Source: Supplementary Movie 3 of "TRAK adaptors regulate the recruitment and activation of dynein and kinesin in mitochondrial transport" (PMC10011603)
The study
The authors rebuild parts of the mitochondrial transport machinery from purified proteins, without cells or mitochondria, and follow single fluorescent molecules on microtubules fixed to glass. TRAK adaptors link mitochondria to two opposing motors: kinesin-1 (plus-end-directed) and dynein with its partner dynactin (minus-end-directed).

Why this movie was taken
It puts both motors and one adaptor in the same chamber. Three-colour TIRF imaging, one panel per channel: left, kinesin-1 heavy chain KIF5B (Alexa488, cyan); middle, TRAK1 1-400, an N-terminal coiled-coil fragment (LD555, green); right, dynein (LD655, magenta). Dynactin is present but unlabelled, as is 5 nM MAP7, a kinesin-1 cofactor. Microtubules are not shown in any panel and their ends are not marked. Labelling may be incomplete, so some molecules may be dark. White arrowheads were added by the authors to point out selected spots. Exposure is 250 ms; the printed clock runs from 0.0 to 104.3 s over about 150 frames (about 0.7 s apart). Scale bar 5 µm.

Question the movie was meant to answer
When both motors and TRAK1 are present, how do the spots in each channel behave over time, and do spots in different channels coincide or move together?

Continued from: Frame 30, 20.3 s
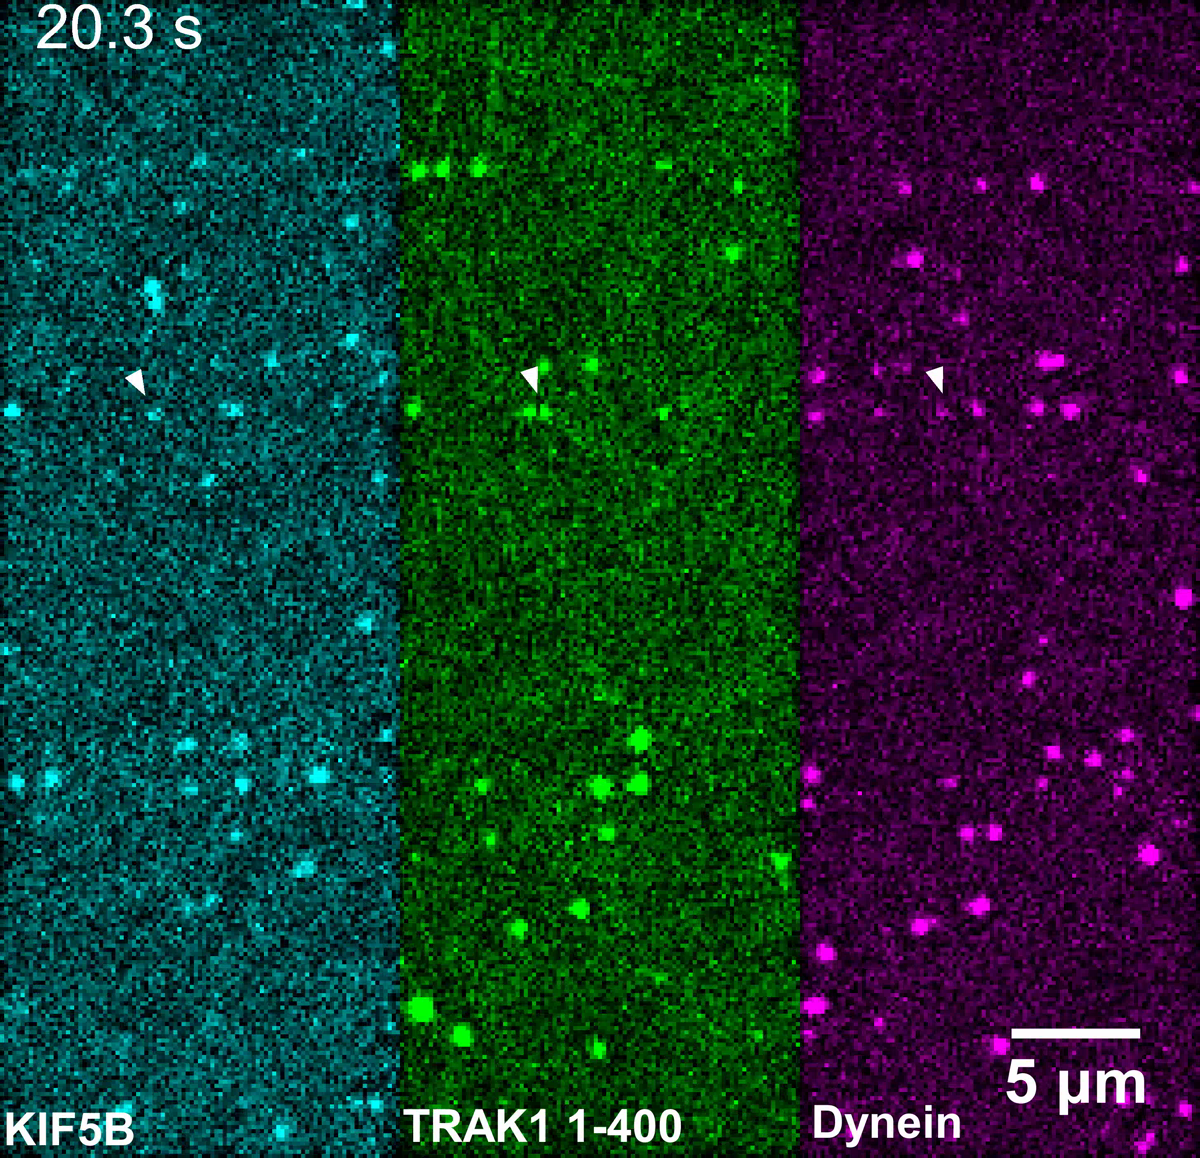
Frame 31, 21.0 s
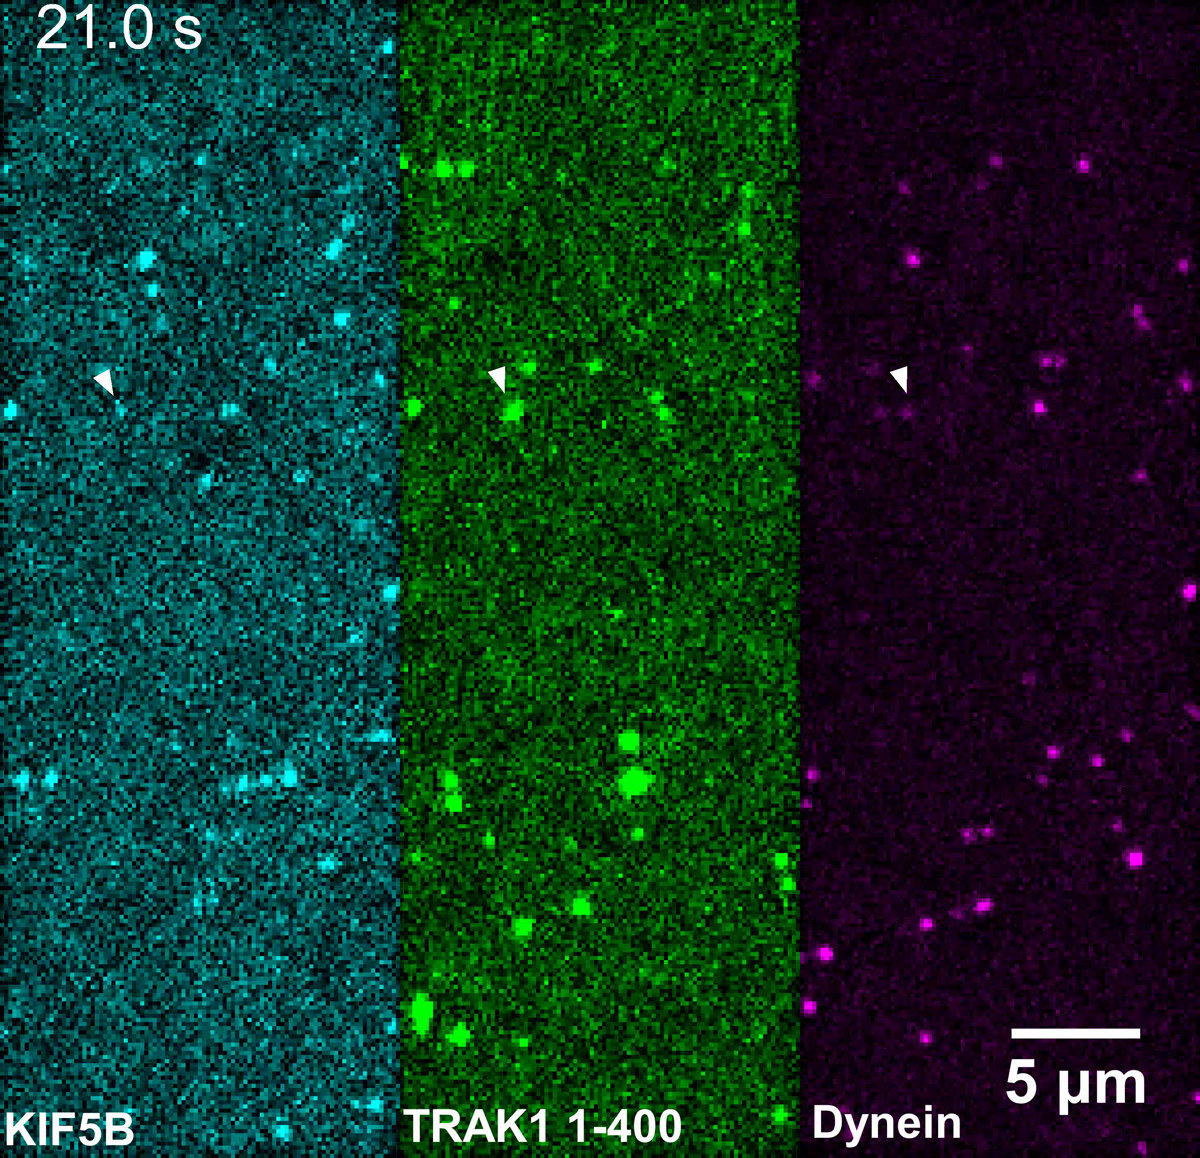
TRAK1 still carries both motors, and the complex has now caught up with the slower TRAK1 ahead. KIF5B, TRAK1 and dynein each advance about 1.2-1.4 µm in 0.7 s, bringing the joint run to more than 10 µm. This step looks faster than before, but one interval is too short to establish acceleration. The two TRAK1 signals have merged into one brighter, broader spot, as expected when a faster complex reaches a slower one. Whether they bind or merely pass cannot be told while they overlap. KIF5B and dynein keep up, so the encounter has not yet stalled the complex.

A parked dynein lies about 1 µm ahead on the same row. The one just passed is no longer visible. Although the dynein panel has dimmed overall, fainter dyneins nearby remain detectable, so that molecule probably detached or bleached. No signal shows it joining the complex. The direction still points to kinesin as the driver, without proving it.

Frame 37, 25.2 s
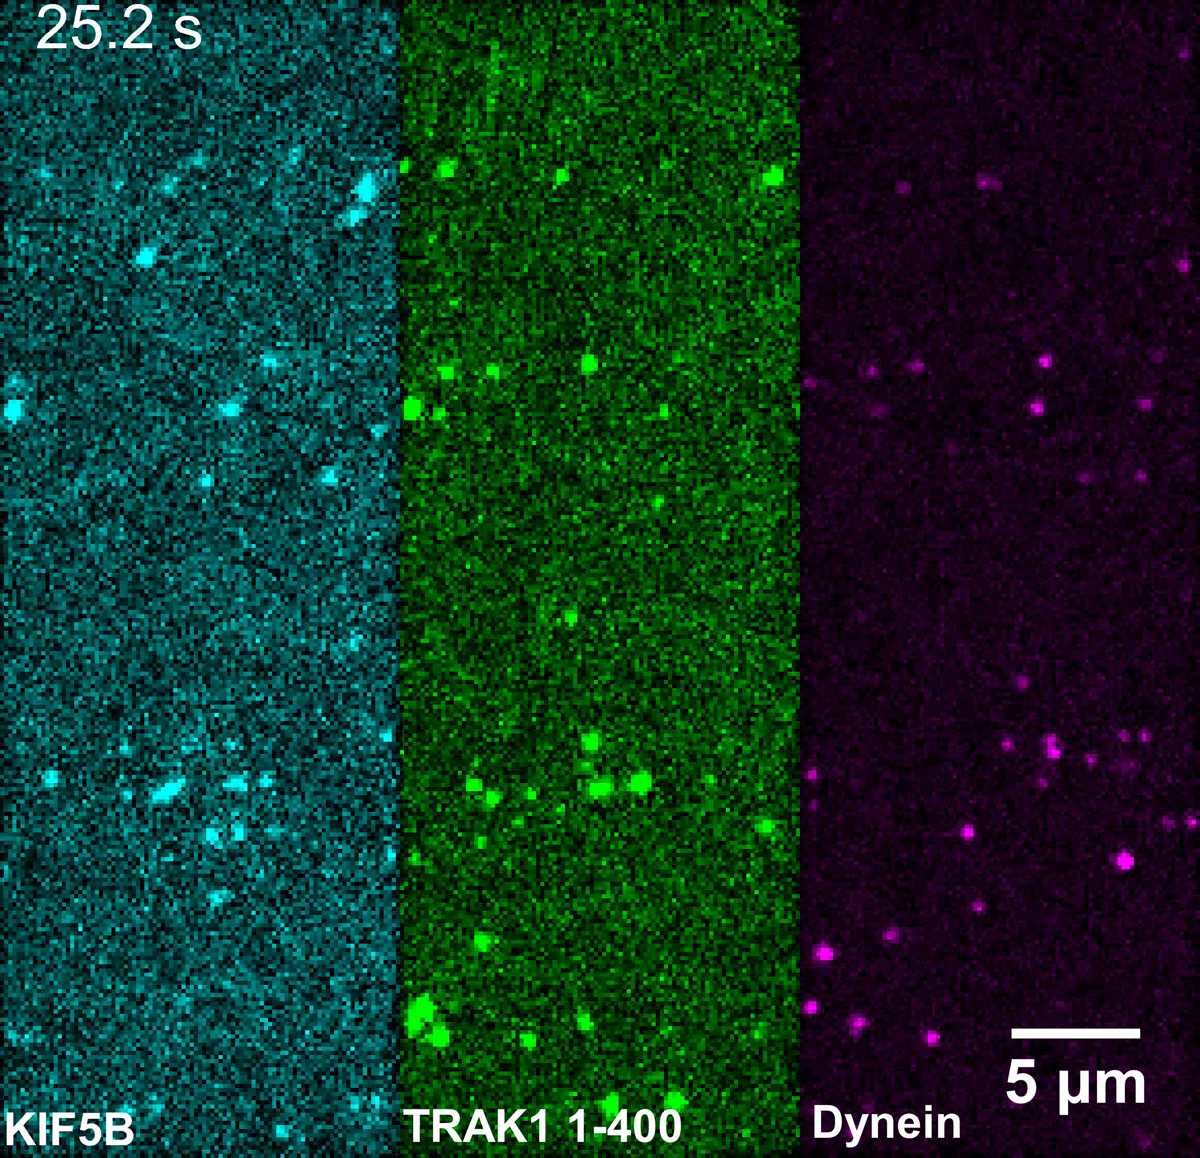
TRAK1 carries its two motors past the slower TRAK1 without collecting it. The merged TRAK1 signal splits by 22.4 s; the complex leads, while the slower molecule trails at about 0.6 µm/s in the same direction. This was therefore overtaking rather than joining, which suggests the two run on separate protofilaments or neighbouring microtubules.

KIF5B and TRAK1 cover roughly another 4 µm at about 1.3-1.4 µm/s, reaching the edge of the field by 23.8 s. Dynein crosses the parked dynein, which stays behind, and is seen again beyond it with KIF5B and TRAK1 at 23.1 s and probably at 23.8 s. The three proteins therefore stay together for about 14 µm, with no reversal.

At the edge, the complex meets a parked KIF5B-TRAK1 spot. TRAK1 there is clearly brighter from 23.8 to 25.2 s and KIF5B slightly so, with no dynein after 23.8 s. KIF5B and TRAK1 may have stalled and joined it, perhaps at a crowded site or microtubule end, while dynein bleached or detached. Alternatively, the whole complex may have left view. Kinesin is the probable driver, but the microtubule's polarity is still unmarked.

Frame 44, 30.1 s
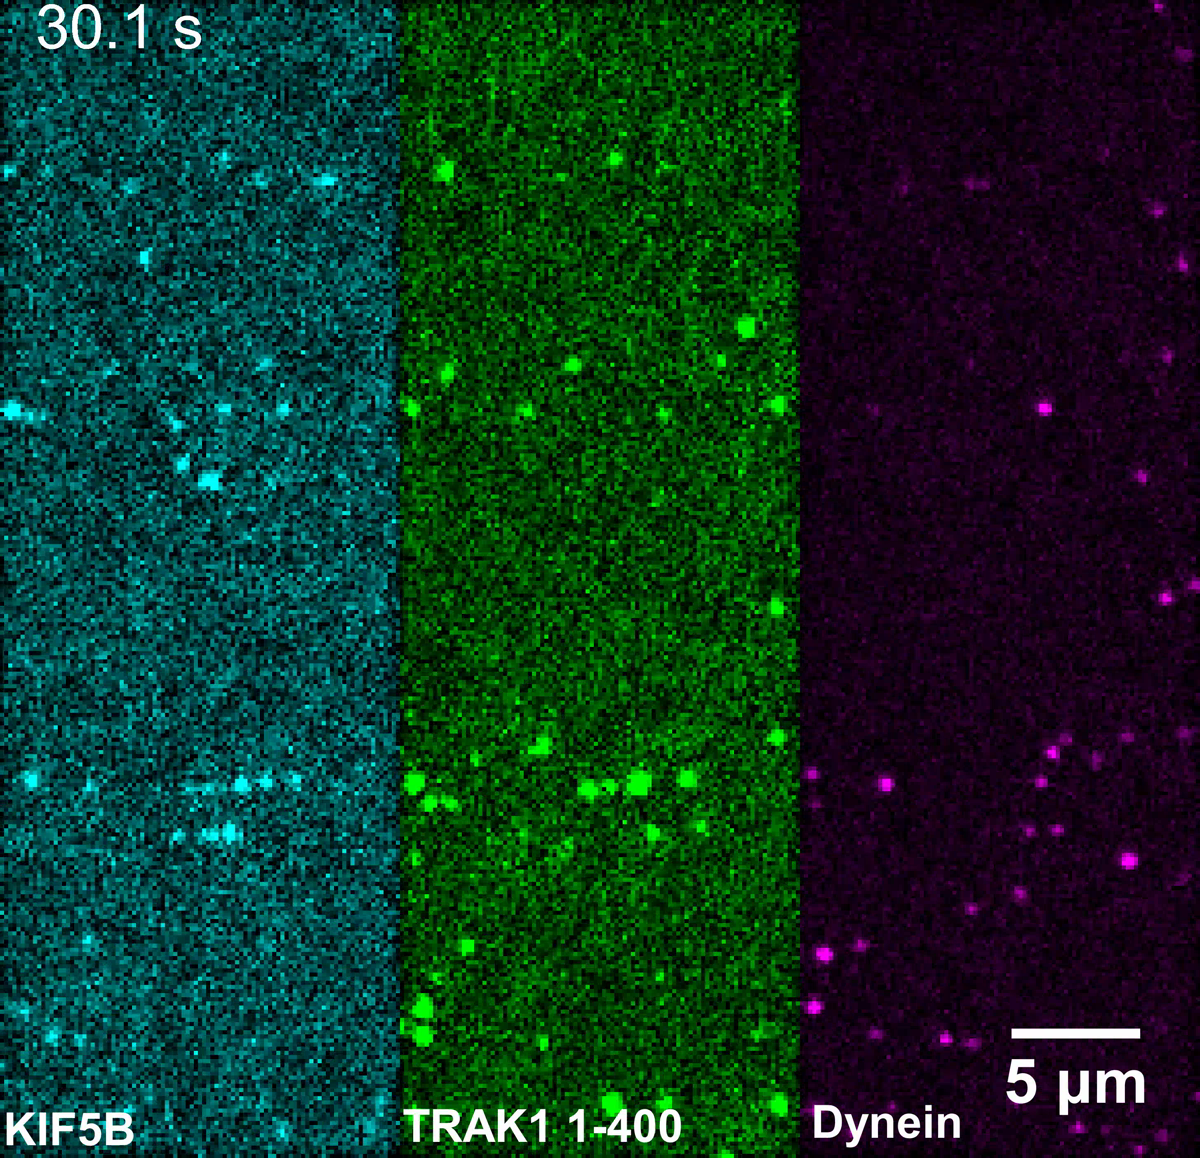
KIF5B and TRAK1 now travel together with no detectable dynein. On a lower microtubule row, a bright TRAK1 enters the field at 26.6 s and runs about 4.4 µm by 30.1 s, at about 1.2-1.3 µm/s. KIF5B keeps pace just behind it from 27.3 s, the same lag expected from sequential exposure. Kinesin-1 probably drives this pair, although dark dynein is possible. The speed matches the earlier three-protein run, so kinesin could have powered that too, with dynein as passenger; similar speed alone cannot prove it.

The pair is heading for a parked KIF5B-TRAK1 site in the lower cluster. Other TRAK1 and KIF5B molecules run into this site from the opposite side, along a line that converges on the row. One such KIF5B advances at about 0.8 µm/s from 25.2 to 26.6 s without visible TRAK1, so kinesin may move without adaptor, perhaps helped by MAP7. Two antiparallel microtubules probably overlap here, and the site may be the plus end of one.

On the original row, the slower TRAK1 reaches the parked KIF5B-TRAK1 spot. From 28.0 s, a TRAK1 appears to leave in the opposite direction, covering about 3.5 µm without clear KIF5B or dynein. Dark dynein or a neighbouring antiparallel microtubule could explain this; whether the slow molecule itself reversed is unclear.

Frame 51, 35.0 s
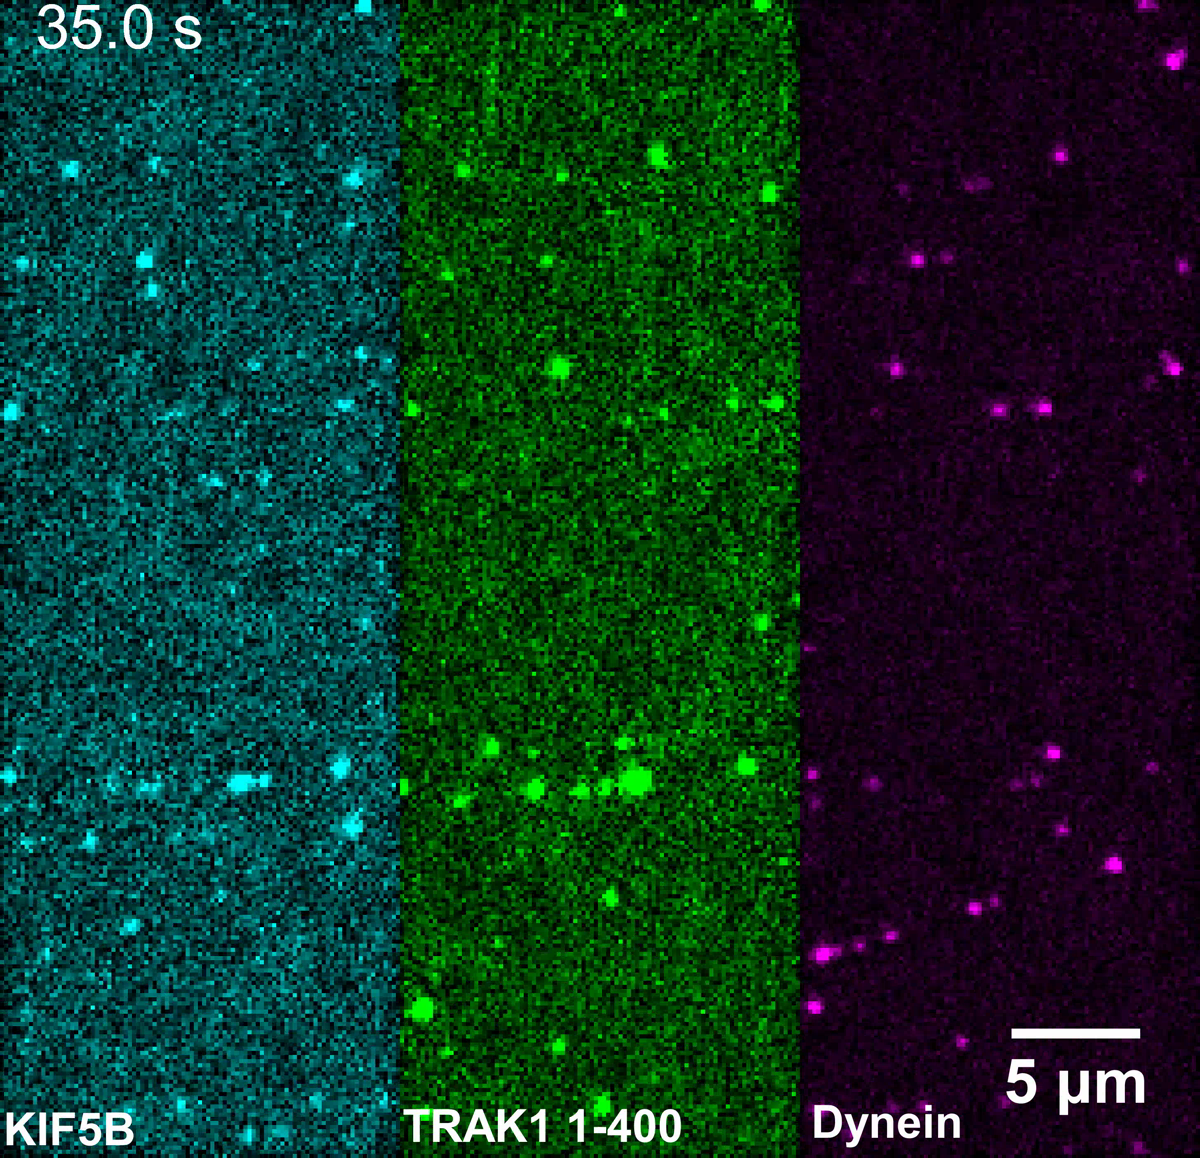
TRAK1 and KIF5B now appear in joint runs in opposite directions, most simply because neighbouring microtubules point opposite ways. In the lower cluster, the bright TRAK1 followed earlier passes through a parked, brighter TRAK1 and emerges at unchanged speed, covering about 6 µm at 1.2 µm/s. KIF5B probably stays aboard, though crowding makes it hard to follow. Just above, another KIF5B-TRAK1 pair runs the other way, about 1.8 µm from 32.2 to 35.0 s. A faint dynein lies beside it at the end, too briefly to show co-transport.

On the row below, KIF5B moves about 5 µm at 1 µm/s without visible TRAK1 or moving dynein. Kinesin probably drives it, which would place that track's plus end ahead. TRAK1 precedes it at about 1.3 µm/s, so a dark kinesin may carry it.

On the original row, the oppositely moving TRAK1 runs nearly 5 µm farther by 33.6 s, confirming sustained transport, but with no visible motor. An antiparallel microtubule or dark dynein remains possible.

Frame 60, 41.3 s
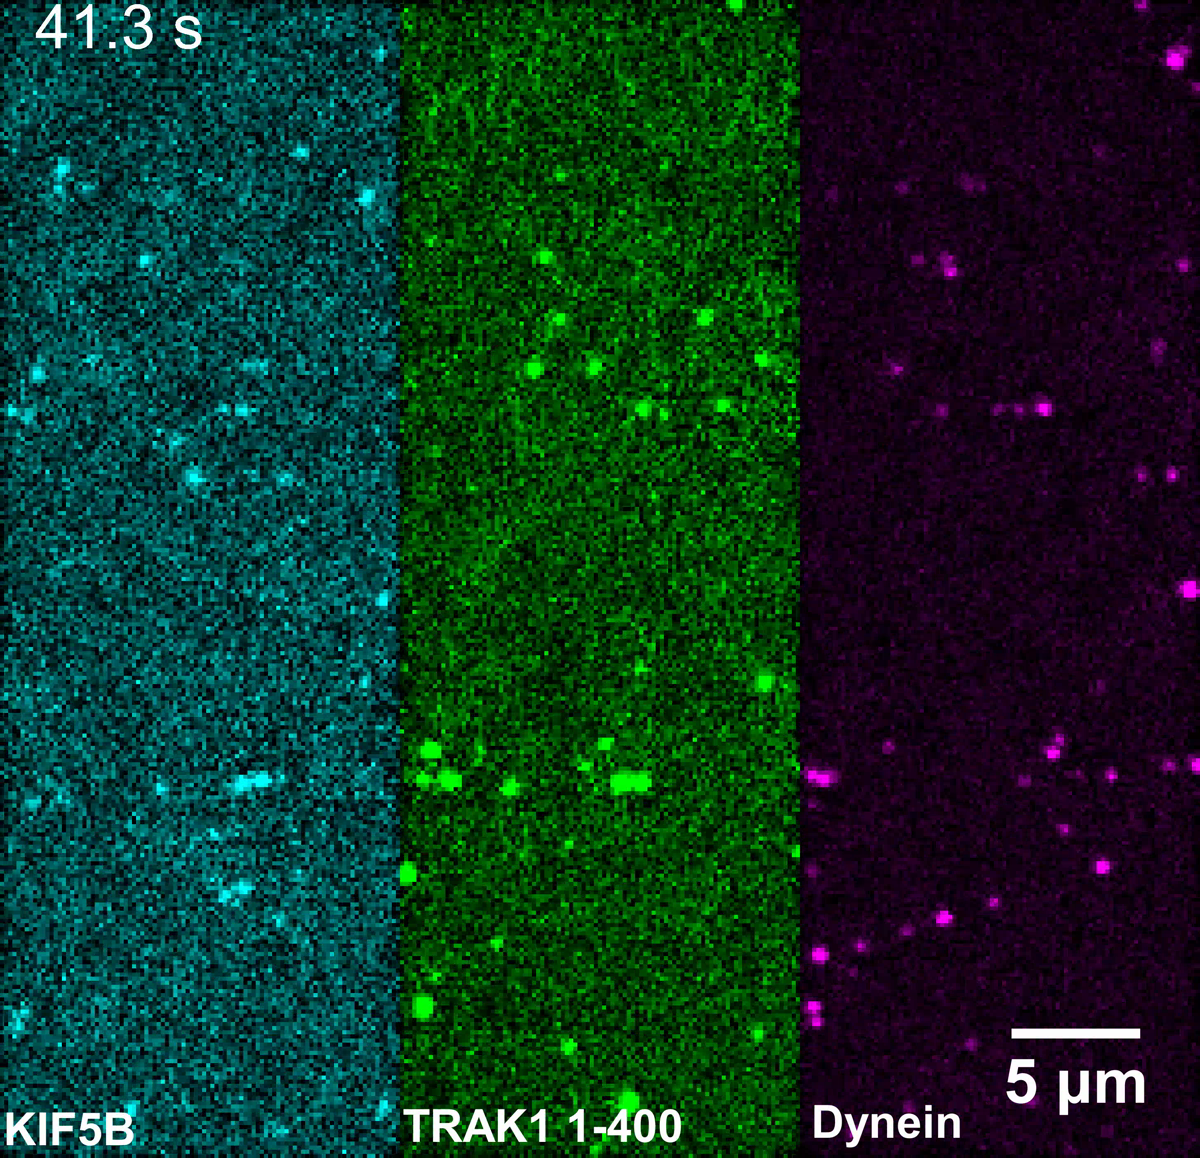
TRAK1 transport falls into fast and slow runs, even on the same row. On the original row, a TRAK1 heading the same way as the three-protein complex overtakes a slower one (about 1.3 versus 0.45 µm/s). Neither visibly takes a motor along: the bright dynein the fast one reaches at 41.3 s was parked there throughout. On the row just above, two more TRAK1s each run about 5 µm at 1.2-1.3 µm/s.

In the lower cluster, at least two fast TRAK1s leave the parked site in succession. They do not come from behind but from the opposite side: one TRAK1 runs toward the site from 35.0 s at about 1.3 µm/s, reaches a point about 2 µm short of it by 39.2 s, and a TRAK1 then departs from that point back the other way at about 1.2 µm/s. The simplest reading is that TRAK1 complexes ride one microtubule to its end and switch to an overlapping antiparallel one, although an exchange of molecules there cannot be excluded.

Near the far edge, KIF5B moves with TRAK1 along a steeply curved microtubule, at only about 0.37 µm/s for 2.3 µm. KIF5B matches TRAK1 at most times, with no visible dynein. Kinesin probably drives it, slowed perhaps by dark dynein, partial inhibition or surface drag.

The oppositely directed KIF5B-TRAK1 pair reaches the field edge by 37.1 s, confirming its joint run.

